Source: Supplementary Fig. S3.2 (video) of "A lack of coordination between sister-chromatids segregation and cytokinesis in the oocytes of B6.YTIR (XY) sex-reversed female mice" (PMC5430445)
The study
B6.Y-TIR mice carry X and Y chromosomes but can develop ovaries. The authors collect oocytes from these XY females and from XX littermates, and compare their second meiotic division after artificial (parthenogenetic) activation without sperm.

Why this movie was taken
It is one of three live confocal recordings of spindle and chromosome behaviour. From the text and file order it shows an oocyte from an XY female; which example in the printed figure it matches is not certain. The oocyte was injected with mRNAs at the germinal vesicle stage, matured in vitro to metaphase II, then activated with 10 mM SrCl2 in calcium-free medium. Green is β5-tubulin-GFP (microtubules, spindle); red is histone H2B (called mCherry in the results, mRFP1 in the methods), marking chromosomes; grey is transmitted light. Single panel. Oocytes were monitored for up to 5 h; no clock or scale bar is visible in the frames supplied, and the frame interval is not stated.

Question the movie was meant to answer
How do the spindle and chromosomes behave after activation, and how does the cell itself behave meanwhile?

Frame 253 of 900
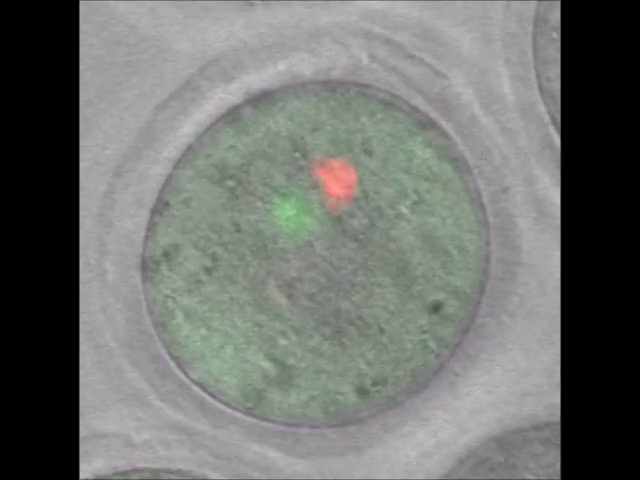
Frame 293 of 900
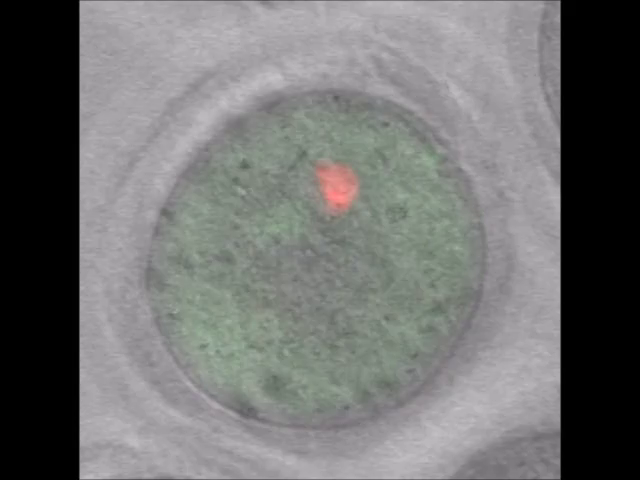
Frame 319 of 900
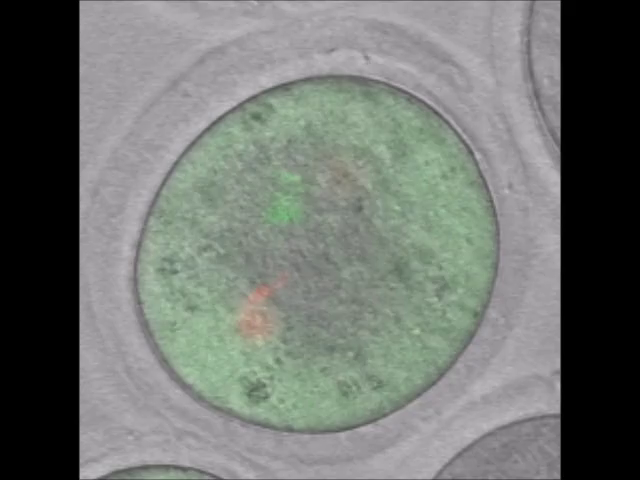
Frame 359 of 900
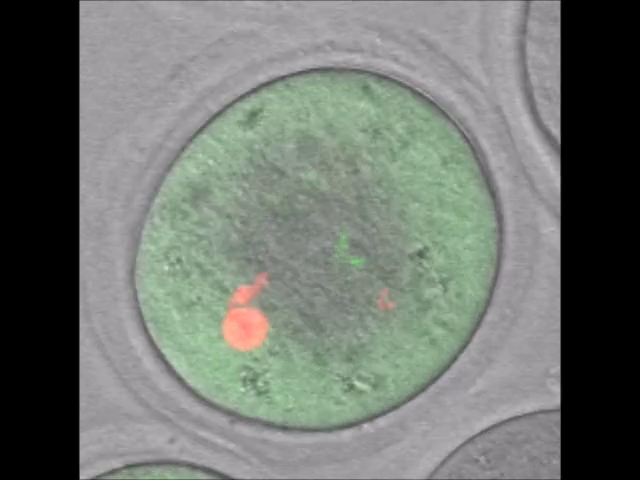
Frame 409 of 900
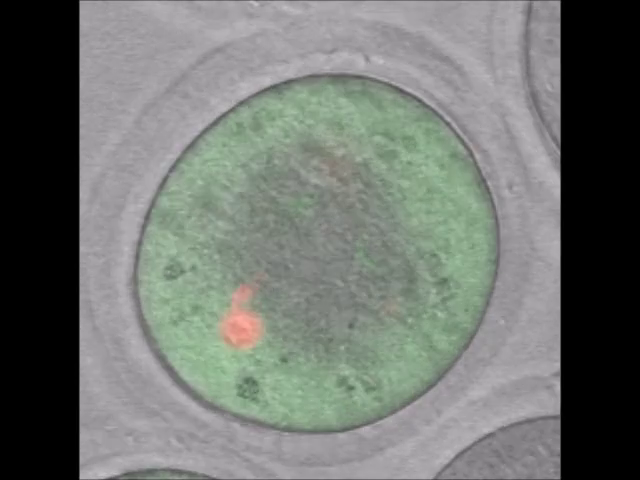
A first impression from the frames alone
A large central domain, poor in tubulin-GFP and coarse granules, becomes distinct as the egg leaves meiosis. Seen: from about frame 257, and strongly by frames 409-487, the egg has two cytoplasmic zones. A fine-textured centre has low tubulin-GFP and few dark granules, and a brighter rim holds the granules. The nuclei, stranded chromosome and tubulin remnants lie near its border. Early frames show no such central disc; the weaker diffuse tubulin-GFP lies on the spindle side and the stronger signal on the opposite side. Inference: an organelle-rich territory (ER or mitochondria, known to gather around meiotic spindles) may have moved inward with the spindle and stayed after it disassembled, excluding soluble tubulin. The notes do not describe this domain. Optical attenuation through a thick egg could contribute, but its late, progressive appearance and the matching granule exclusion argue against optics alone.

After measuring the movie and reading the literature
Tubulin-poor centre forms in one activated egg
In one mouse egg activated without sperm, the centre of the cell became poor in free tubulin and in coarse granules as the meiotic spindle vanished, leaving a brighter rim; what fills the centre was not tested.

The deciding tests are missing: no inert tracer and no organelle label exist for this egg, so what fills its centre is unknown. What can be settled is whether the tubulin-poor centre is real. It is, in 1 of 1 egg.

The movie repeats 24 focal sweeps. Near matched planes, the centre/rim ratio of tubulin-GFP is about 1 in the first six sweeps, falls between about frames 257 and 355 as the last spindle pieces vanish, and holds near 0.35 in all later sweeps. The rim brightens while the centre dims, which bleaching would not do. The dip is present in the first plane of each late sweep and its ratio is flat to plane 5, so attenuation is an unlikely main cause. Coarse granules thin about two-fold in the centre, although the centre was already poorer from sweep 3.

The idea that an organelle territory travelled inward with the spindle is weaker. In favour, tubulin-poor cytoplasm is also darker in transmitted light, from the first sweep (r=0.76) and more tightly at the end (mean 0.82). Against it, the two areas lie on opposite sides of the egg in sweeps 5-8, and in the first sweep the dark area lies on the other side of the centre from the spindle. In the XX egg (S3.1) the tubulin-poor area moves but the dark area hardly does. S3.3 has a somewhat dark centre with no tubulin loss, so part of the match may be two round patterns coinciding.

The other movies also narrow the claim. One of two GFP movies shows a dim centre, and that egg is XX: its contrast does not deepen after anaphase and granules lie inside the zone. S3.3, an XY egg, lacks it. Thus it is not an XY trait on this evidence, and granule thinning is not its regular partner. In the three S2 eggs opened, granules look central.

A dense organelle-rich centre remains my first choice at about 50%, with a rim-limited microtubule network next at 25%; the two can coexist. Damage to this one egg cannot be ruled out.

The authors print the dark centre in Fig 6 (XY1, 300:00) but do not discuss it in the passages read. The nearest opened paper is on the human zygote halo, where granules move inward. Strontium-activated mouse eggs also relocate mitochondrial RNA around the pronucleus. What is left as new is a single tubulin-poor, granule-thinned centre. Co-injecting an inert fluorescent protein with ER and mitochondrial labels would decide its nature.

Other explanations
1. Interphase microtubules or bound tubulin mainly in the rim, centre network-free: about 25%, can coexist. For: timing with spindle loss and pronuclei; mouse zygotes form a cytoplasmic network then (PMC7864974). Against: no filaments resolved; transmitted light also darkens in the centre (-7.9 to -12.7).
2. Optical attenuation or scattering as main cause: about 10%. For: the transmitted centre is darker in all three GFP movies, and in S3.3 the centre/rim ratio falls with depth. Against: in the main movie the dip is strong in the first plane and its ratio is flat (0.27-0.30) down to plane 5; early planes lack it.
3. Damage or poor quality of this single egg (IVM, injection, 5 h imaging): about 10% as the root cause; not testable here.
4. Display scaling, layer coupling or bleaching: about 2%. Neighbour stays 0; rim rises as centre falls; S3.3 r is near 0.
5. Tubulin release or synthesis alone: about 3%. It cannot lower the centre, though it may feed the rim.

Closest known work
Nearest opened: PMC8620661 (passages), human zygote cytoplasmic halo: granules move to the centre, periphery clears, later reversed; regarded as microtubule-organised. Same: centre/rim zoning around pronuclear time. Differs: human, fertilised, granules go inward instead of thinning in the centre, no tubulin readout.
PMC2082410 (opened, passages): mouse MII eggs and strontium parthenotes; mitochondrial 16S rRNA moves from the spindle half to around the pronucleus. Differs: RNA stain, polar body expelled. Its mtHSP70 was even in cytoplasm, which speaks against simple mitochondrial clustering in normal eggs.
PMC7864974 (opened, passages): microtubule network forms with pronuclei in mouse zygotes; supports rival 1.
PMC6959240 (abstract in search only, not opened): ER-derived vesicles and mitochondria around the MI spindle.
Left as new: only the tubulin-poor, granule-thinned centre in one XY parthenogenetic egg, already visible though unremarked in Fig 6.

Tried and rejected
Tracking the zone through sweeps 5-8: GFP-poor and transmitted-dark centroids disagreed and the spindle mask hollows the centre, so the migration claim was dropped. Ratios in sweeps 6-8 not used. First granule threshold gave almost no central counts; replaced in a check. Pronuclear exclusion as a calibration dropped because red overlay contaminates green. S3.3 tables in checks were truncated; checks cover it. S3.3 shows a small fall in p5/p95 at plane 4 (0.78 to 0.66) but none at plane 6 (0.71, 0.71). Frames were not converted to minutes.

